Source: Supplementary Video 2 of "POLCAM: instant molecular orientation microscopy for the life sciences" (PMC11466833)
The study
The authors put a polarization camera (tiny polarizers at 0°, 45°, 90° and −45° over the pixels) on a wide-field fluorescence microscope to measure the position and orientation of single fluorescent molecules, and test it on several samples.

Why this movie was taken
It is a test on a purified sample, with no cells. α-Synuclein fibrils assembled in vitro are stuck to poly-L-lysine-coated coverglass in PBS with 1 nM Nile red, a dye that binds fibrils reversibly (TAB-PAINT); spots are single dye molecules. The movie is an edited presentation of one recording. It opens with a maximum intensity projection (left) beside unprocessed data (right); later stages show background-corrected data, a polarization colour map (hue, polarization angle; saturation, degree of linear polarization; brightness, intensity), and a reconstruction built from accumulating localizations, coloured by in-plane dye angle ϕ (printed colour wheel, 0–180°). A label gives acquisition time, up to 10 s, and localization count. Scale bar 10 µm.

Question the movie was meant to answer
Where do single Nile red molecules bind on the fibrils, and how are they oriented relative to them?

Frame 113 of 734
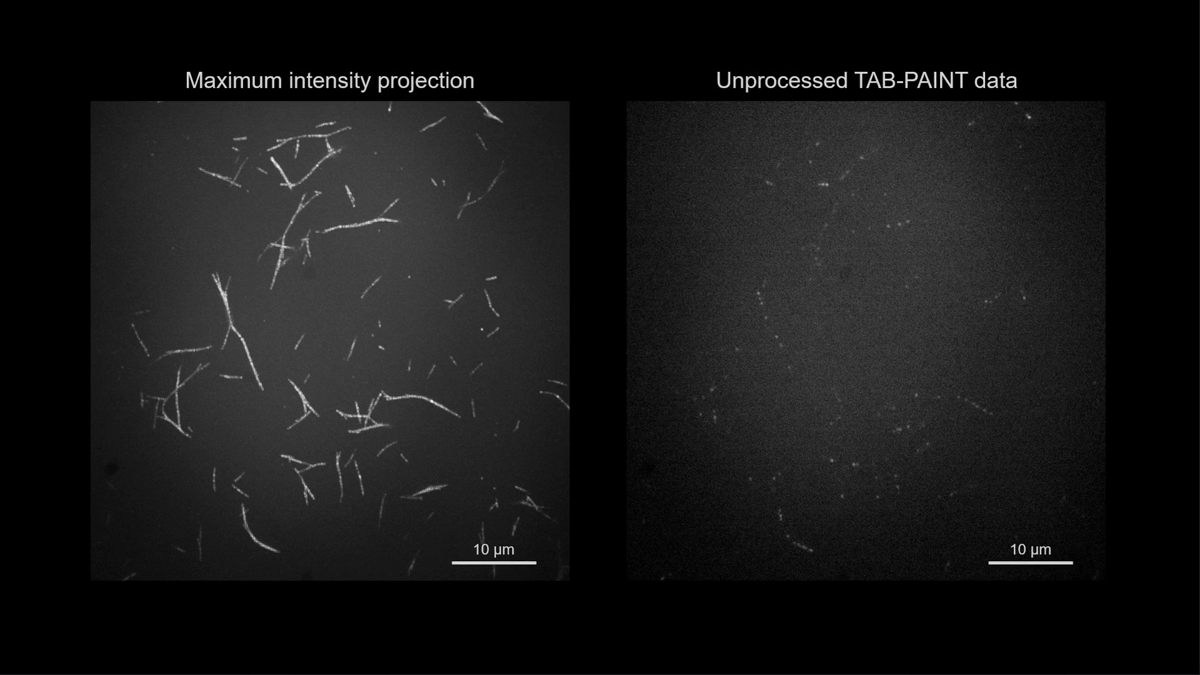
The sample is α-synuclein, the protein that accumulates in Parkinson's disease, assembled into amyloid fibrils and held on poly-L-lysine glass. From structural work, such fibrils stack β-strands across their long axis, so side chains repeat along it and form surface grooves, some hydrophobic. Nile red is nearly dark in water but brightens in a nonpolar site, so a molecule lights up when it docks and disappears when it leaves or bleaches. Because a dye emits light polarized according to its dipole, the polarization camera can ask whether these sites hold Nile red at a fixed angle to the fibril.

At this moment only a small fraction of the sites are lit: isolated spots, several strung in rows, mark single dyes or a few unresolved ones. Their rows match fibrils in the maximum projection, where binding summed over time fills in filaments from about a micrometre to roughly 15 µm long. Binding therefore favours fibrils over bare glass, and sites are spread along their lengths. Forks and crossings are probably overlapping or bundled fibrils, since diffraction hides single filaments about 10 nm wide. The diffuse haze probably includes unbound dye. One grey-scale frame shows neither binding lifetimes nor orientation.

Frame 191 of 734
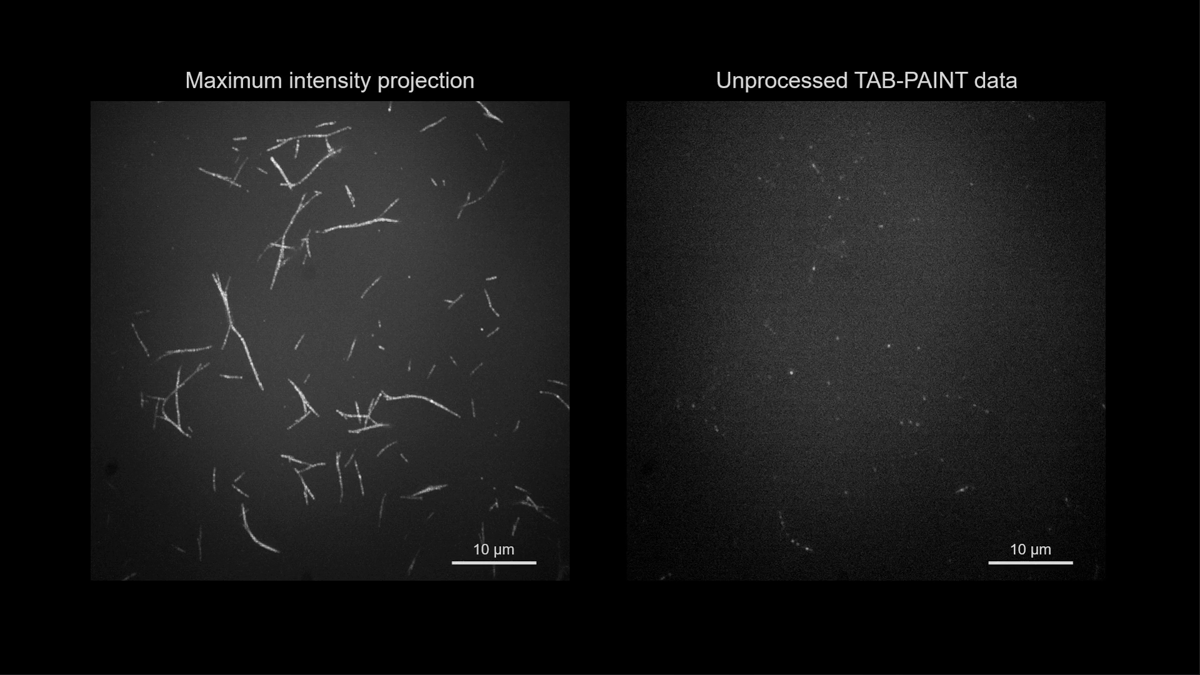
Nile red is exchanging on a fixed scaffold: sites light and go dark while the fibrils stay put. The long forked fibril shows this best. It carried several lit sites along its upper half, then went almost entirely dark, then lit near its lower end, where one bright molecule or unresolved cluster now sits. The bright pair at the fibril near the top edge has faded, while short fibrils in the middle now carry single spots.

New spots keep falling on the lines of the projection, so many sites along each fibril can hold dye, but few are filled at once. Lit sites fluctuate without a clear decline, which suggests that dye from solution replaces molecules that leave or bleach; these frames cannot separate those two losses. This sparse turnover is what lets neighbouring sites be located one by one. Spot brightness varies, perhaps through dwell time, dipole tilt or unresolved neighbours, but orientation remains unreadable here.

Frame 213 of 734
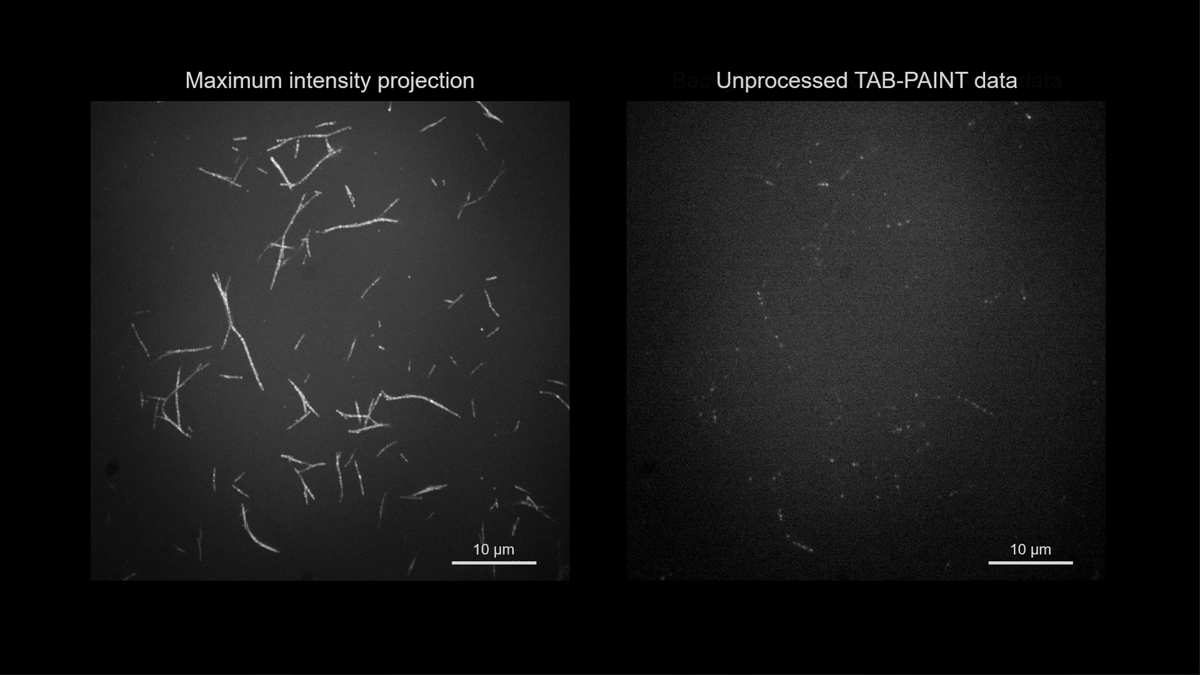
Nile red reloads the forked fibril before this interval ends, so its dark spell was empty sites rather than lost ones. The bright spot near its lower end disappears early. A position on its upper part then lights, darkens and lights again, a pair appears and goes at mid-length, and just before the end dye sits on the upper part and in a row down the lower half at once. The long, nearly horizontal fibril above fills to a row of sites in the same image, and the fibril at the upper right edge brightens again.

Return to the same spot within the diffraction limit fits reversible docking: a site vacated by one dye, or several sites too close to resolve, can take another. Some spots last one image and others several, so dwell times probably vary. Several sites lighting together on one fibril could be chance; nothing here demonstrates cooperative binding. Overall occupancy stays sparse without a clear decline, so bleaching has not visibly exhausted the dye supply.

The last pattern is not new binding: the footage has jumped back to its opening image and holds there, so the string on the forked fibril and the dotted tail of the curved fibril right of centre are the first molecules shown again.

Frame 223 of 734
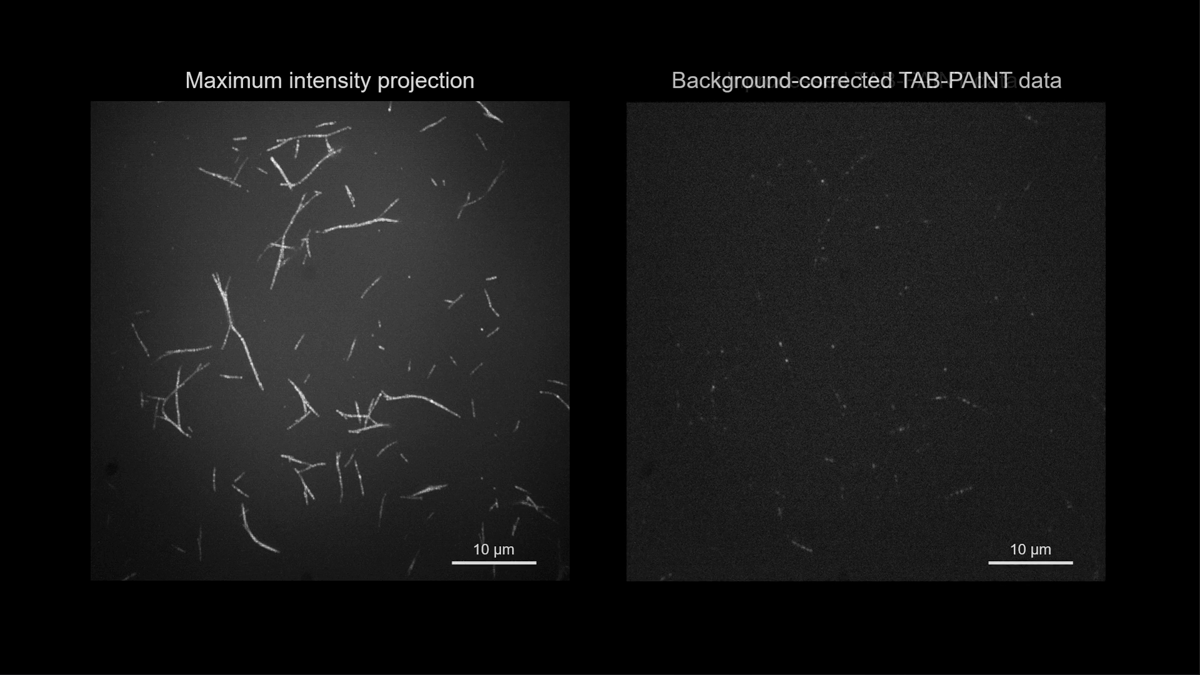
The fibrils here carry docked Nile red from another moment of the recording, not a fresh set that has just bound: the view dissolves from the held opening image to a background-corrected image whose spots match those of a raw image shown about midway through the raw footage. The differences between the two are therefore not kinetics. On the forked fibril, the string of spots gives way to two bright spots in the lower half; the long, nearly horizontal fibril above it goes from a row of lit sites to one bright site near its left end plus a faint one. Both sets fall on the filaments of the projection, again pointing to many sites per fibril with few filled at once.

Because the same molecules can be compared before and after correction, the result is clear: the broad glow goes while the fibril-aligned spots stay in place, so docked dye is separable from a smooth background, which probably comes partly from unbound or out-of-focus dye. The dimmer spots need not mean weaker binding, since subtraction and display scaling also lower them. Dye orientation is still unreadable.

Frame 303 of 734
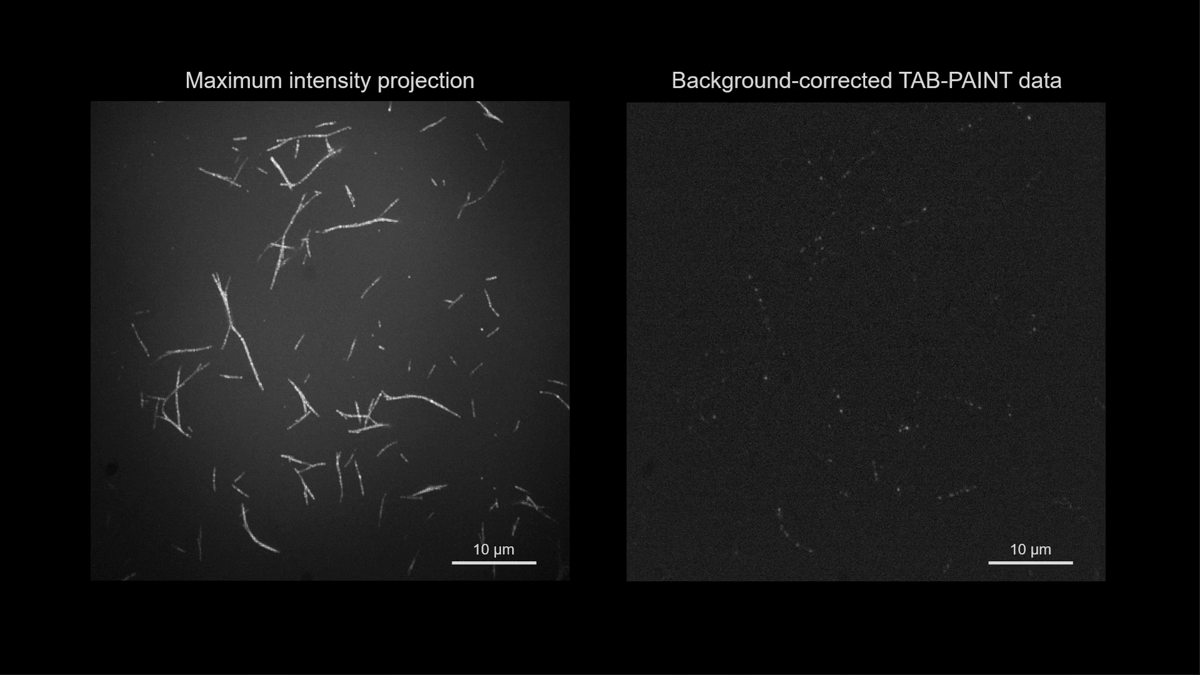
The docked Nile red shown here is largely the same set of molecules already seen in the raw footage, now without background, so most of these changes do not add independent turnover. Early in the interval the images repeat a late stretch of the raw data in its order: the forked fibril carries dye on its upper arm and later a pair lower down. A short stretch in the middle appears to be new, with a row down the forked fibril's lower half and a changing row on the nearly horizontal fibril. After that the footage switches between earlier moments. The bright pair low on the forked fibril returns because its opening image is shown again, and the final string on its upper half, with one site below, is also an image from the raw stage.

Within the stretches that run in order, lit sites appear and vanish in place rather than travelling along the fibril, which suggests independent docking from solution, though brief sliding between images cannot be excluded. Returning spots say nothing here about favoured sites or rebinding. Occupancy remains sparse without steady decline in any stretch, so dye supply and accessible sites are not visibly running out. Dye orientation is still hidden in these intensities.

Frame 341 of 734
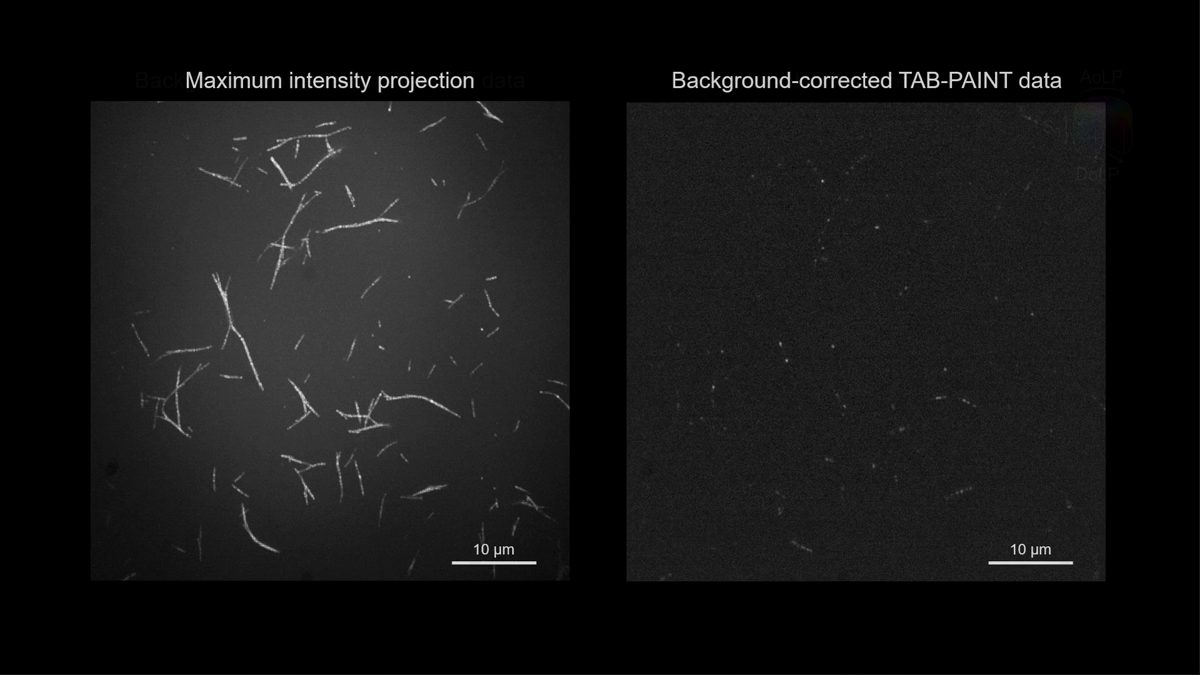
No new exchange of Nile red can be read here: almost every image repeats one already shown, and the recording is then held on a single image. The nearly horizontal fibril seems to go from scattered sites to a faint few, to a bright site toward its left end with others near its right end, then to a row along its length, and finally to one bright site plus a faint one. The forked fibril seems to empty and regain dye, ending with a bright pair in its lower half. These are the same molecules as before, seen again in blocks taken from different moments.

The blocks still show how few sites are filled at any one time and that every lit set falls on the same filaments. The last spots stay identical across the whole field while the polarization key fades in, so this is a pause in playback, not prolonged binding. That held image is the one with which the background-corrected view began, so its bright pair is the same two molecules, not a return to favoured sites.

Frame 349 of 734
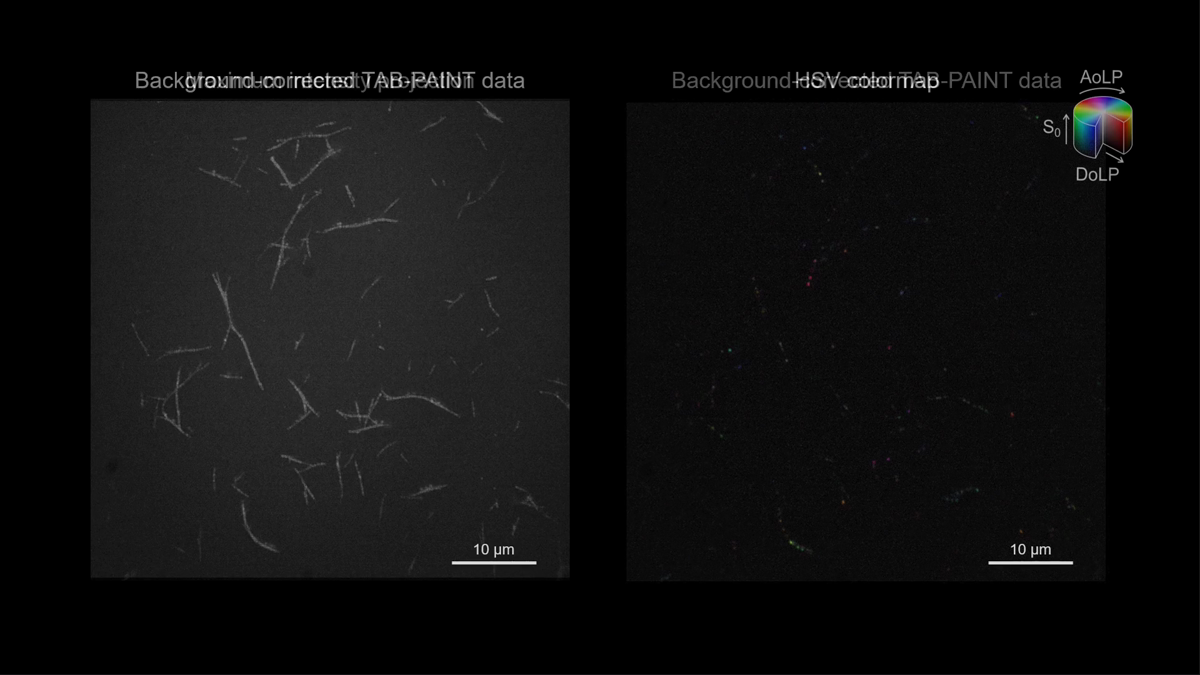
Docked Nile red now reveals its polarization angle for the first time, and that angle appears to follow the fibril beneath it. Spots on the steep fibril just above the forked one share one angle, with a similar one on a short upright fibril lower down. Dye on two nearly horizontal fibrils in the upper half has a clearly different angle, and spots on the curved fibril near the bottom share another, close to that of a spot on the similarly tilted fibril at the upper right corner.

Freely tumbling dye would show no such pattern, so the sites probably hold the dipole at a preferred angle to the fibril axis, as expected if Nile red lies in grooves along it. In other amyloid studies it lies roughly parallel, but the key carries no angle values to test that here. The evidence is still a handful of spots, and the dissolve into the polarization map makes weak saturation uninformative about dye wobble and the changed spot pattern uninformative about turnover.

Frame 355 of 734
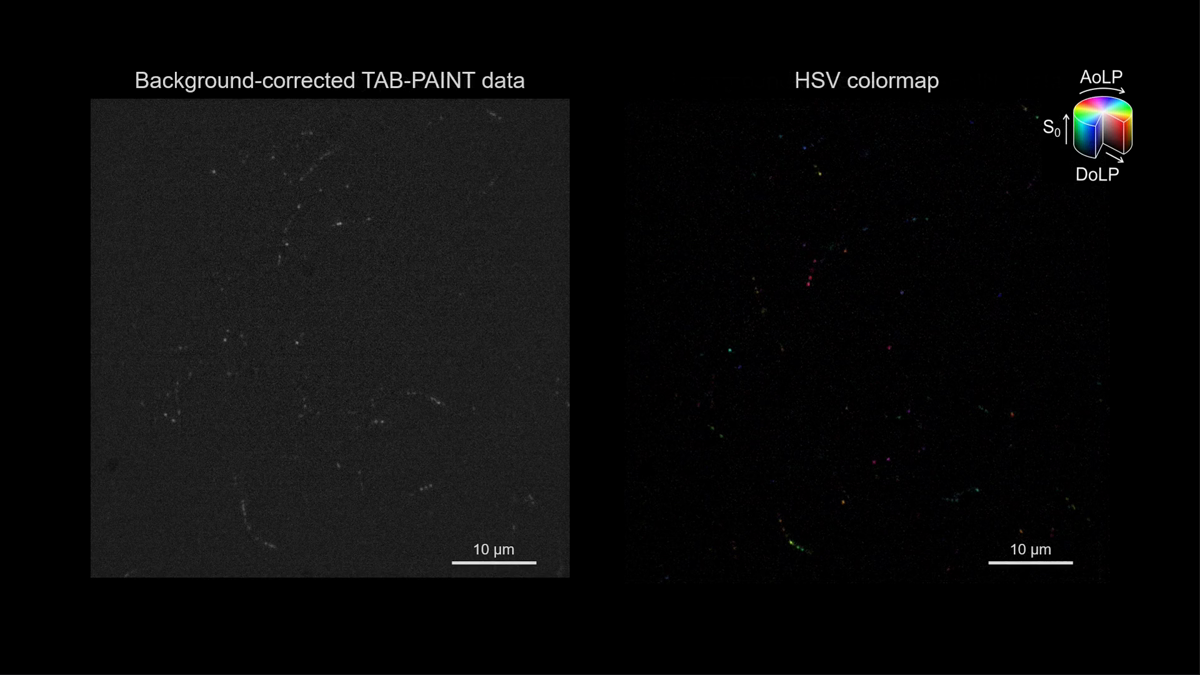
Docked Nile red appears strongly polarized now that the grey-scale layer has cleared, with many spots well saturated. Those molecules probably lie largely in the plane of the glass without wobbling freely, although noise can inflate saturation in dim spots.

The angle pattern also holds up. Because polarization angle repeats every 180°, opposite sides of the key are 90° apart, and dye on the steep fibril lies almost opposite dye on the nearly horizontal one, as their near-perpendicular axes would predict. On the curved fibril near the bottom, the angle seems to shift slightly between neighbouring spots where it bends, which again suggests that the local groove sets the dipole. That supports a fixed offset from the axis, but not yet its value.

Spot positions in the map stay the same, so there is no turnover to read. The two panels show different sets of spots, probably different acquisition times, and cannot be paired molecule by molecule.

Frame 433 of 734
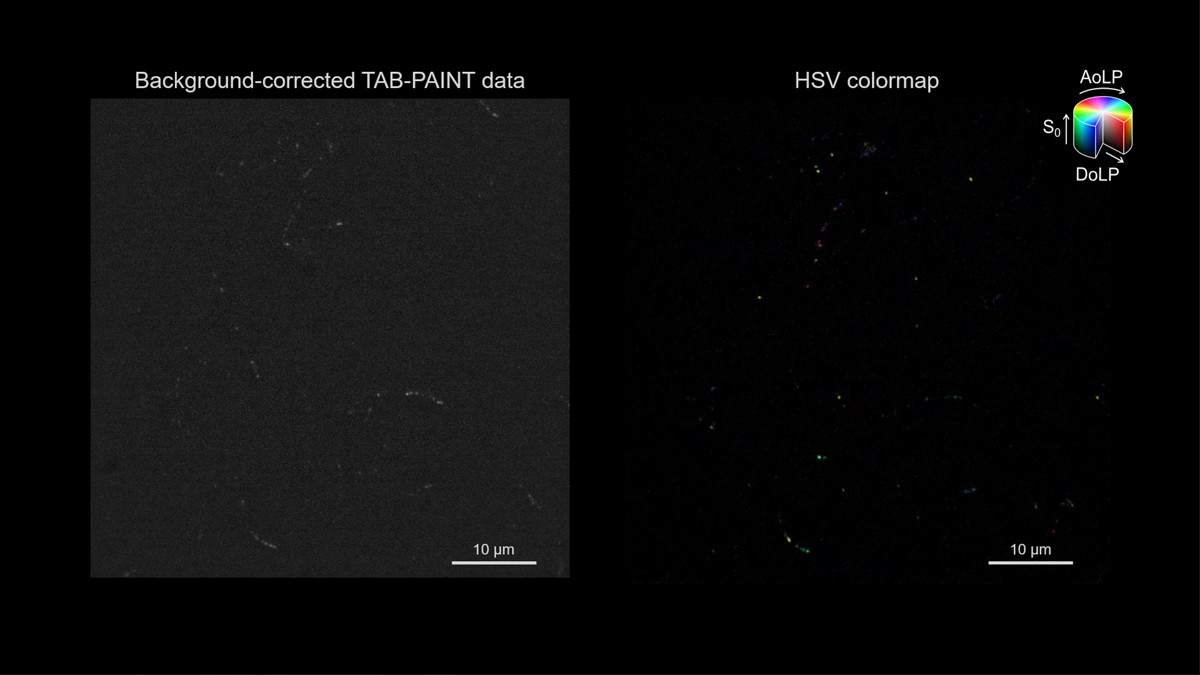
Nile red is turning over again in the polarization map, and successive molecules docking on one fibril keep returning to much the same angle. That points to the fibril's grooves, rather than each dye's chance pose, setting the dipole. The short, gently rising fibril near the bottom right is refilled repeatedly in different patterns, yet its dyes stay within a narrow part of the key, while the steep fibril mostly brings back a very different range.

Angle also tracks local direction. Dye on the curved fibril near the bottom shifts steadily from its steeper to its shallower end, and the arched fibril right of centre shows a similar graded shift. Across fibrils, the order of angles broadly follows the order of axis tilt, which strengthens the case for a roughly constant offset, though its value is still unread.

A few spots disagree with their neighbours, perhaps through overlapping fibrils, nonspecific binding or noise in dim spots. Occupancy stays sparse, without a sustained loss of binding.

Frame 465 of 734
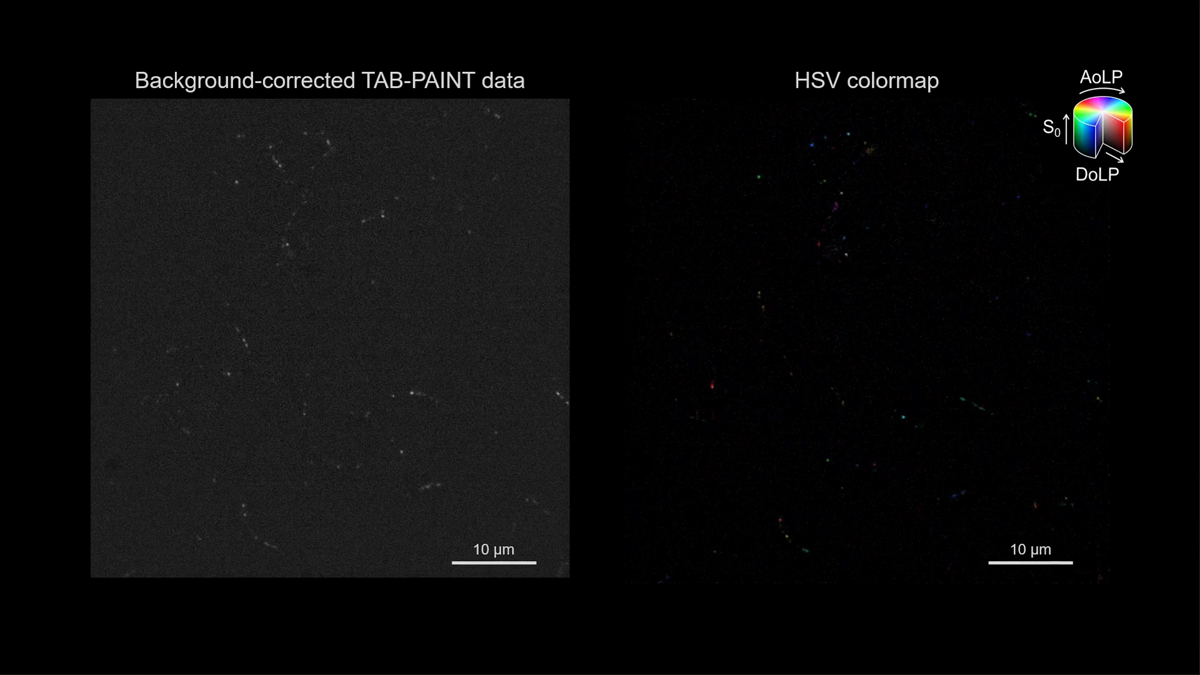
Nile red keeps exchanging, and more fibrils now pass the same test: different dyes landing on one filament adopt similar angles. The steep fibril stays within one stretch of the key, with a graded shift from its upper to its lower part. Just below and left of it, the forked fibril, which leans the opposite way, refills at several sites with dye in an adjoining stretch, as its tilt would predict. On the curved fibril near the bottom, newly lit dye at the steeper end extends the earlier gradient. Local direction therefore still appears to set the dipole.

One site toward the left edge is lit in most images after it appears, at nearly one angle but varying brightness. In the maximum projection it lies on a near-vertical fibril close to where another crosses it, and its angle resembles that of dye on other steep fibrils. A long dwell, rapid refilling, or neighbouring dyes closer than the resolution could each keep it lit.

A brief bright spot by the arched fibril has a very different angle from the dye along the arch, but the projection shows a short steep fibril there that meets the arch's end. The spot lies on that fibril and its angle suits its tilt, so it is not an exception to the alignment. The offset remains unmeasured.

